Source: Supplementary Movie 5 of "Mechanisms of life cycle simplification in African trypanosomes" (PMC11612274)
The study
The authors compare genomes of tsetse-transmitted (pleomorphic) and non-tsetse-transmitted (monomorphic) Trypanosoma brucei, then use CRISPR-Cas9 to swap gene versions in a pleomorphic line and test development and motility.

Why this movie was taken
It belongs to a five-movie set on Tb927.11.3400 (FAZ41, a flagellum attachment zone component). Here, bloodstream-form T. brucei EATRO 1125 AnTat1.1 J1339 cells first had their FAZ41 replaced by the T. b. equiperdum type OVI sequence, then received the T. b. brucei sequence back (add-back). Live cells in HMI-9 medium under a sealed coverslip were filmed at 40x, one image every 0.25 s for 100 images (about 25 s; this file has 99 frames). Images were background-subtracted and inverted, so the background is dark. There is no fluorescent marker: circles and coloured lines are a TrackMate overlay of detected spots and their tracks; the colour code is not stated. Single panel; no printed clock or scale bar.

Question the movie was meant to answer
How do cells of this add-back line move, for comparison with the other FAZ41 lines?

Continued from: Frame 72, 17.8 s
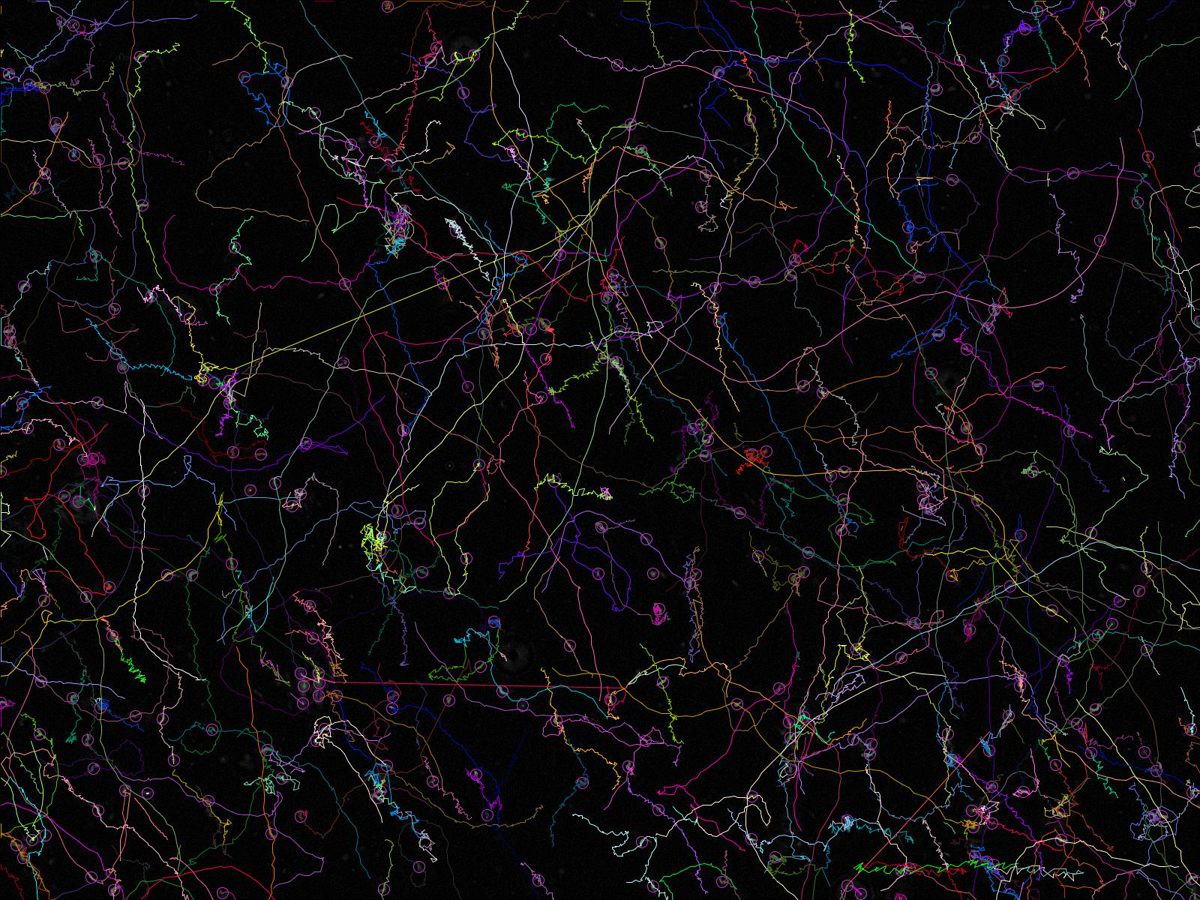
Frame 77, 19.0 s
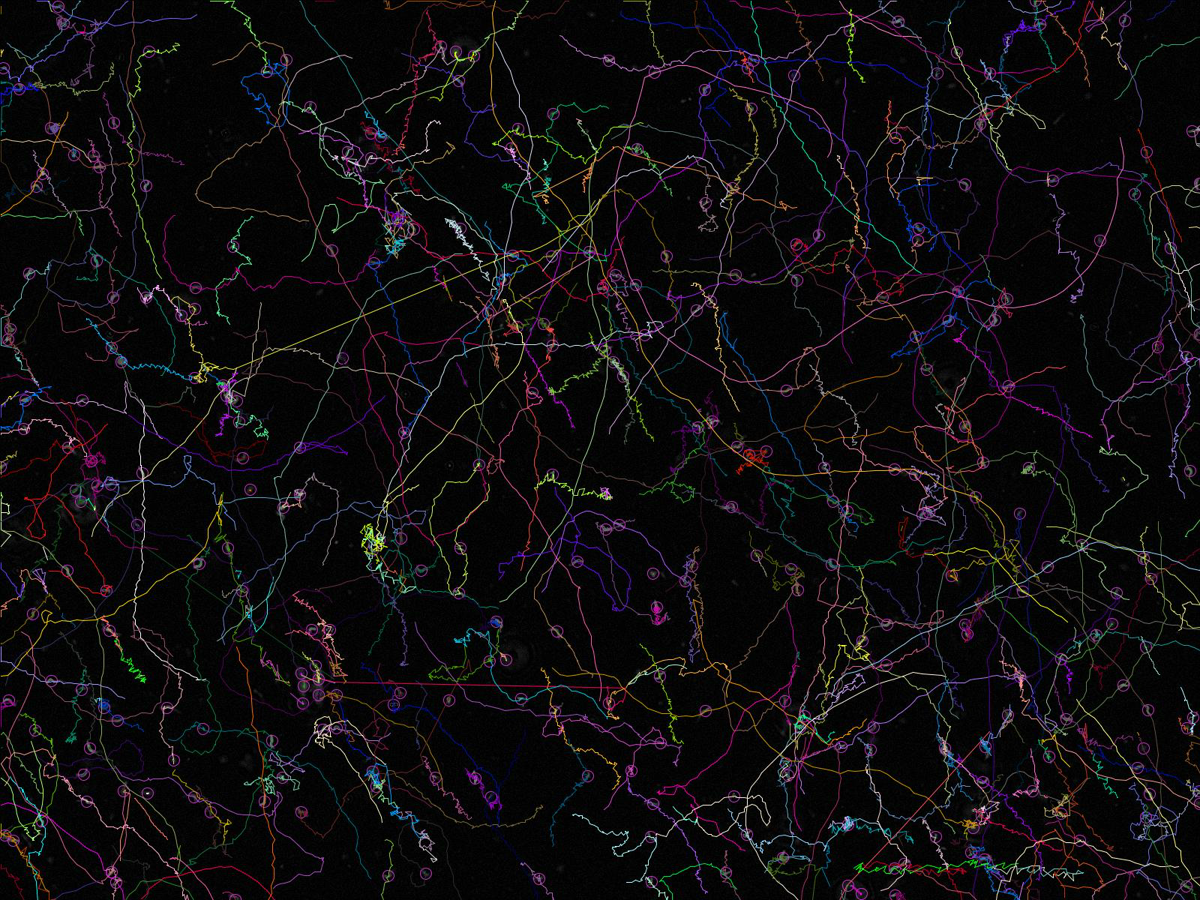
The parasites remain in the same mixed state, and two swimmers now come to a stop. Left of the middle, the cell that had reversed its course slows and nearly halts after about 3 s of return. Near the left edge, the cell that had stopped and turned earlier stalls again at the end of a further long run. Such recurrent stops between runs fit the two-state run-and-tumble pattern described for trypanosomes in other work (PMC3358310). Just below the middle, by contrast, a swimmer keeps its run, gaining about two and a half marker-circle widths on its arc until it is about one width from the slower cell ahead. Its progress does not slow as the gap closes, so its probably sustained tip-to-base waves continue despite a near neighbour.

Right of the middle, two adjacent detections stay side by side on a compact, knotted track. They could be a late-dividing cell, two cells held together or one bent body detected twice. Division could explain poor travel, but is unproven.

The isolated left-centre object and the faint body below the middle remain fixed. FAZ41's contribution remains untested.

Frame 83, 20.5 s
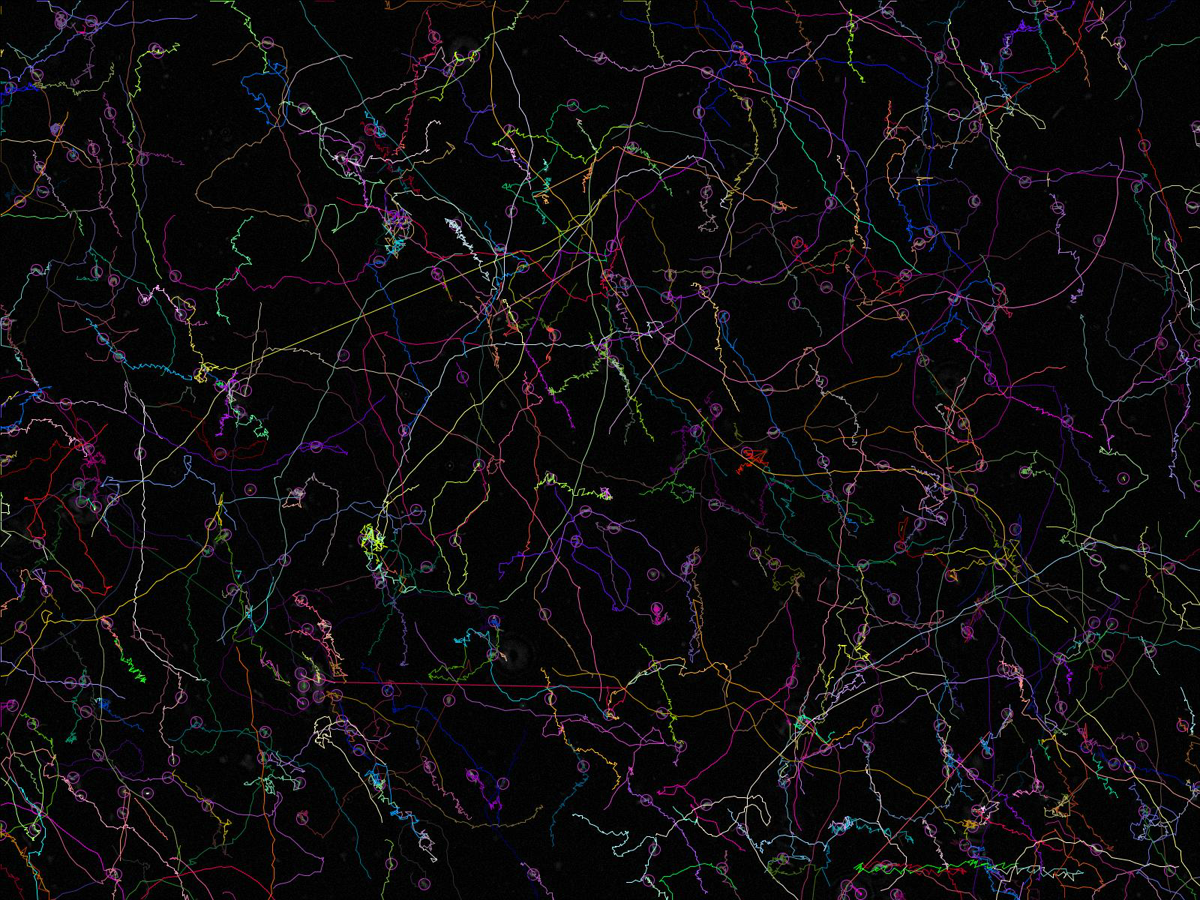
The parasites remain in the same mixed state, and the stalled swimmers resume travel. Left of the middle, the cell that had reversed its course turns again and gains about one and a half marker-circle widths back toward where it had first stopped, so it has now changed its direction of travel twice. The cell near the left edge also leaves its stop and heads back. Stops in these cells are thus pauses between runs, not loss of motility.

The close pair just below the middle has separated. One cell stays near the meeting place while the other gains about two widths along the arc, so they were not lastingly stuck together. The approaching swimmer probably slipped past with its tip-to-base waves continuing.

Farther right and lower, two cells close on each other along nearly the same line, and their gap shrinks to roughly a third. The adjacent detections on the knotted track right of the middle stay together, so a dividing cell, a held pair and a doubly detected cell all remain possible. The isolated left-centre object and the faint body below the middle are still fixed, and FAZ41's part remains untested here.

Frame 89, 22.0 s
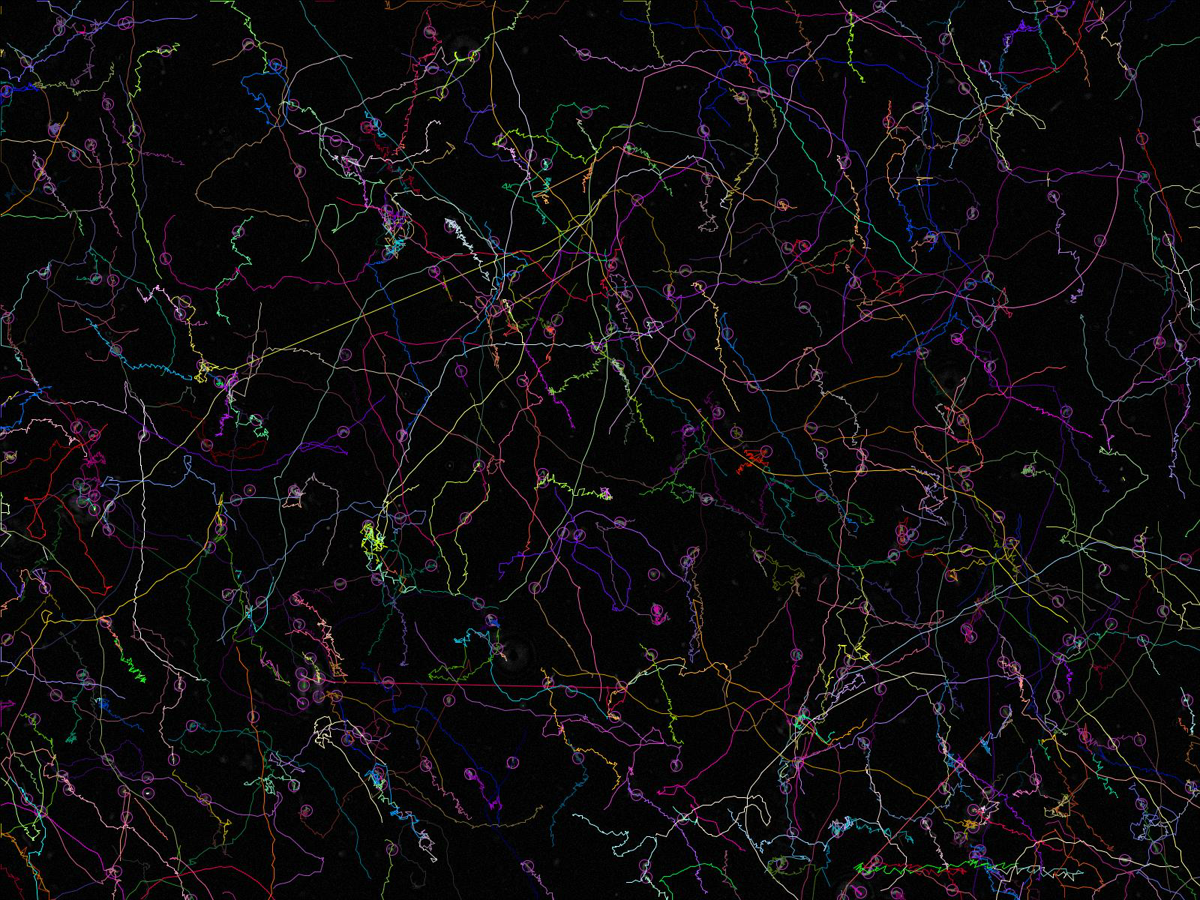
The parasites remain in the same mixed state, with swimmers still making runs and fixed bodies still fixed. Left of the middle, the cell that turned back twice advances about two and a half marker-circle widths along a smooth path, so it is again a persistent swimmer; one in the upper right gains about as much. Both fit sustained tip-to-base waves. Toward the lower right, two neighbouring cells move apart: one holds its place while the other gains nearly two widths, so their closeness did not mean lasting attachment to each other.

Near the left edge, several swimmers cross a blurred, rounded body, and detections crowd there. The blur itself has been present in the same place all along, so it is probably debris or a stuck clump out of focus, and the brief brightening comes from the cells passing over it.

The isolated left-centre object is still fixed after 22 s, as is the faint body below the middle, so their state outlasts nearly the whole recording. FAZ41's part cannot be judged from this line alone.

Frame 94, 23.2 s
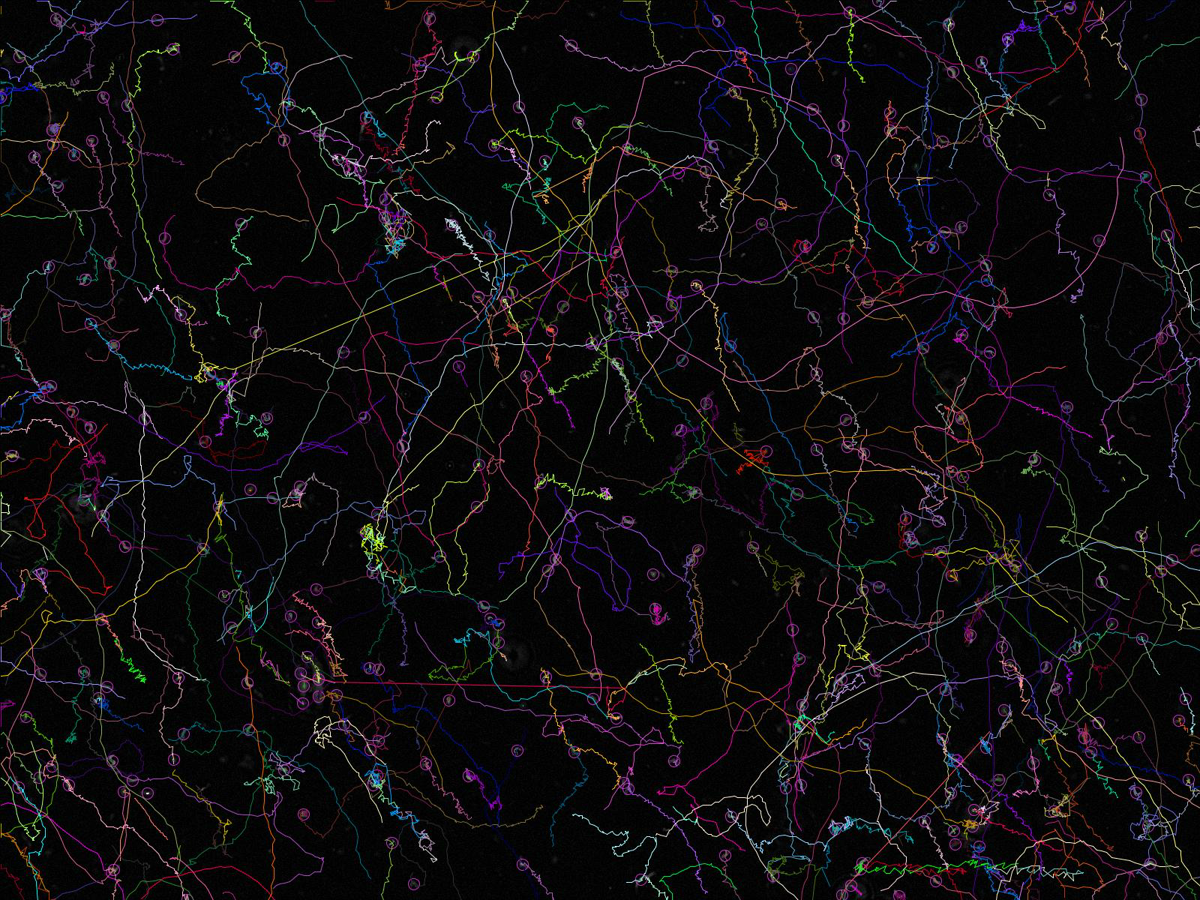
The parasites remain in the same mixed state, with no collective change as the recording nears its end. Just above the middle, one cell advances about four marker-circle widths along a smooth arc without visibly backing up, while a neighbour to its lower right gains only about one. Both fit sustained tip-to-base waves that yield very different thrust per unit time. The cell left of the middle that turned back twice gains about two widths more, now past its earlier crossings and on a new heading.

Just below and left of the middle, two cells that were almost side by side move apart to about five widths. Their closeness was therefore an encounter rather than a lasting attachment or a dividing pair.

Most of the cells that had crowded over the blurred body near the left edge move off it, so fewer detections remain there, while the blur itself persists.

A cell on a knotted track right of the middle now barely shifts, consistent with intermittent beating or partial attachment. The isolated left-centre object and the faint body below the middle remain fixed. FAZ41's contribution stays untested here.

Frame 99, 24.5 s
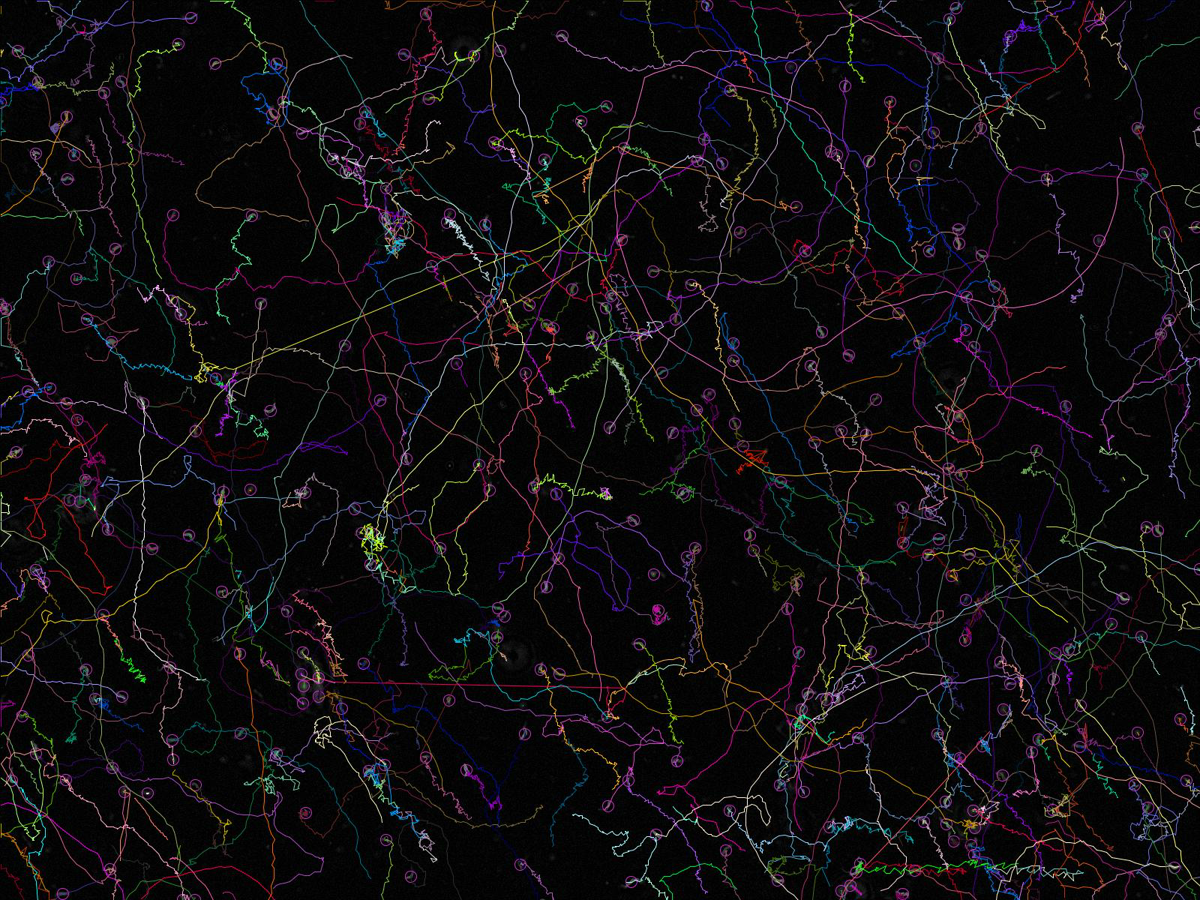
The parasites end the recording as they began, as a mixed population in which sustained swimmers coexist with cells that do not travel. Right of the middle, one cell gains about three marker-circle widths along a smooth path without visibly backing up, while a neighbour higher and to its left gains just under two. Tip-to-base waves probably remain dominant in both, with different thrust or drag.

The isolated left-centre object and the faint body below the middle have stayed put throughout while loose particles drifted by, so they are held on the glass and may not be live cells. The wriggling cell beside the latter has stayed too, as a cell beating while held would. The blurred body near the left edge is unchanged, with a few detections on and around it.

This add-back line can therefore swim persistently, and some cells stop and reverse their course or turn sharply before a new run. Whether they do so by reversing the beat is not visible at one image per 0.25 s. Whether restoring the *T. b. brucei* FAZ41 sequence changed speed, straightness or turning depends on comparison with the parental and type OVI lines.

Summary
Bloodstream-form *T. brucei* swims with one flagellum attached along its body by the FAZ. In other work, tip-to-base waves pull the cell forward, while base-to-tip or alternating beats produce reversals and tumbling (PMC3499580). Beating is unresolved here, so wave direction is inferred from displacement.

From 0 to 24.5 s the parasites stayed a mixed population with no collective change. Neighbours took different headings, so they propelled themselves, but faint suspended particles shared a slow drift of about 0.3 marker-circle width per second, which carries weakly moving cells too. With that drift removed, the typical advance was about 0.9 width per 1.25 s; about one in six advances reached two widths and about one in a hundred reached four. An upper-left cell rounded a bend without stopping and held its new heading from 9.0 to 15.2 s. A cell left of the middle ended a long outward run at about 15 s, swam back along its path for about 3 s, then turned again at about 19 s. Other cells also stopped before turning, at about 4 and 10.5 s. Some jittered on compact tracks. A few compact bodies, including the isolated left-centre one, never moved despite the drift, and were probably debris or dead cells on the glass.

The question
This movie answers partly. It shows how these add-back cells move: some swim persistently along smooth or gently curved paths at unequal speeds, some alternate runs with stops and turns, and many make little net progress on jagged or knotted paths. Runs are clear at 3.0, 4.2, 6.5 and 23.2 s; stops and turns at 4.2–5.5, 11.2 and 15.2–20.5 s; poor progress at 7.8, 11.2 and 12.5 s. In other work only about a quarter of bloodstream forms swim persistently in HMI-9 (PMC3499580), so a minority of good swimmers does not by itself mean a defect. The movie cannot show whether restoring *T. b. brucei* FAZ41 changed motility. The companion movies hold far fewer tracked cells and differ in drift: fast tracks made up 31% here, 35% in the wild-type sequence line and 18% in the type OVI line, but the last rests on only 22 tracks, so no difference is established. Replicate, drift-corrected track statistics are needed.

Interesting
1. Speed and directional persistence can separate: slow cells also follow smooth arcs (5.5, 6.5 and 12.5 s). Wave direction may be stable while frequency, thrust or drag varies. I am fairly sure of the pattern, though swimming out of plane or drift could mimic slow travel, and unsure of the cause. High-speed imaging at controlled depth would test it.

2. One cell reversed its course twice, with a stop before each return (15.2–20.5 s). I am confident of the change in travel, not of its mechanism: base-to-tip swimming, or a pivot and renewed tip-first swimming. The second is favoured, because sustained backward swimming was otherwise seen only in confined or viscous settings (PMC3499580). Filming at 200 or more frames per second with a labelled flagellum would separate them.

3. Fixed bodies are of two kinds. Compact ones show no bending and resist the drift (0.0–24.5 s), while a cell just below the middle keeps wriggling in place (from 9.0 s). The first are probably not live cells and should be left out of motility statistics; the second is probably a held swimmer. A viability dye and higher magnification would confirm this.

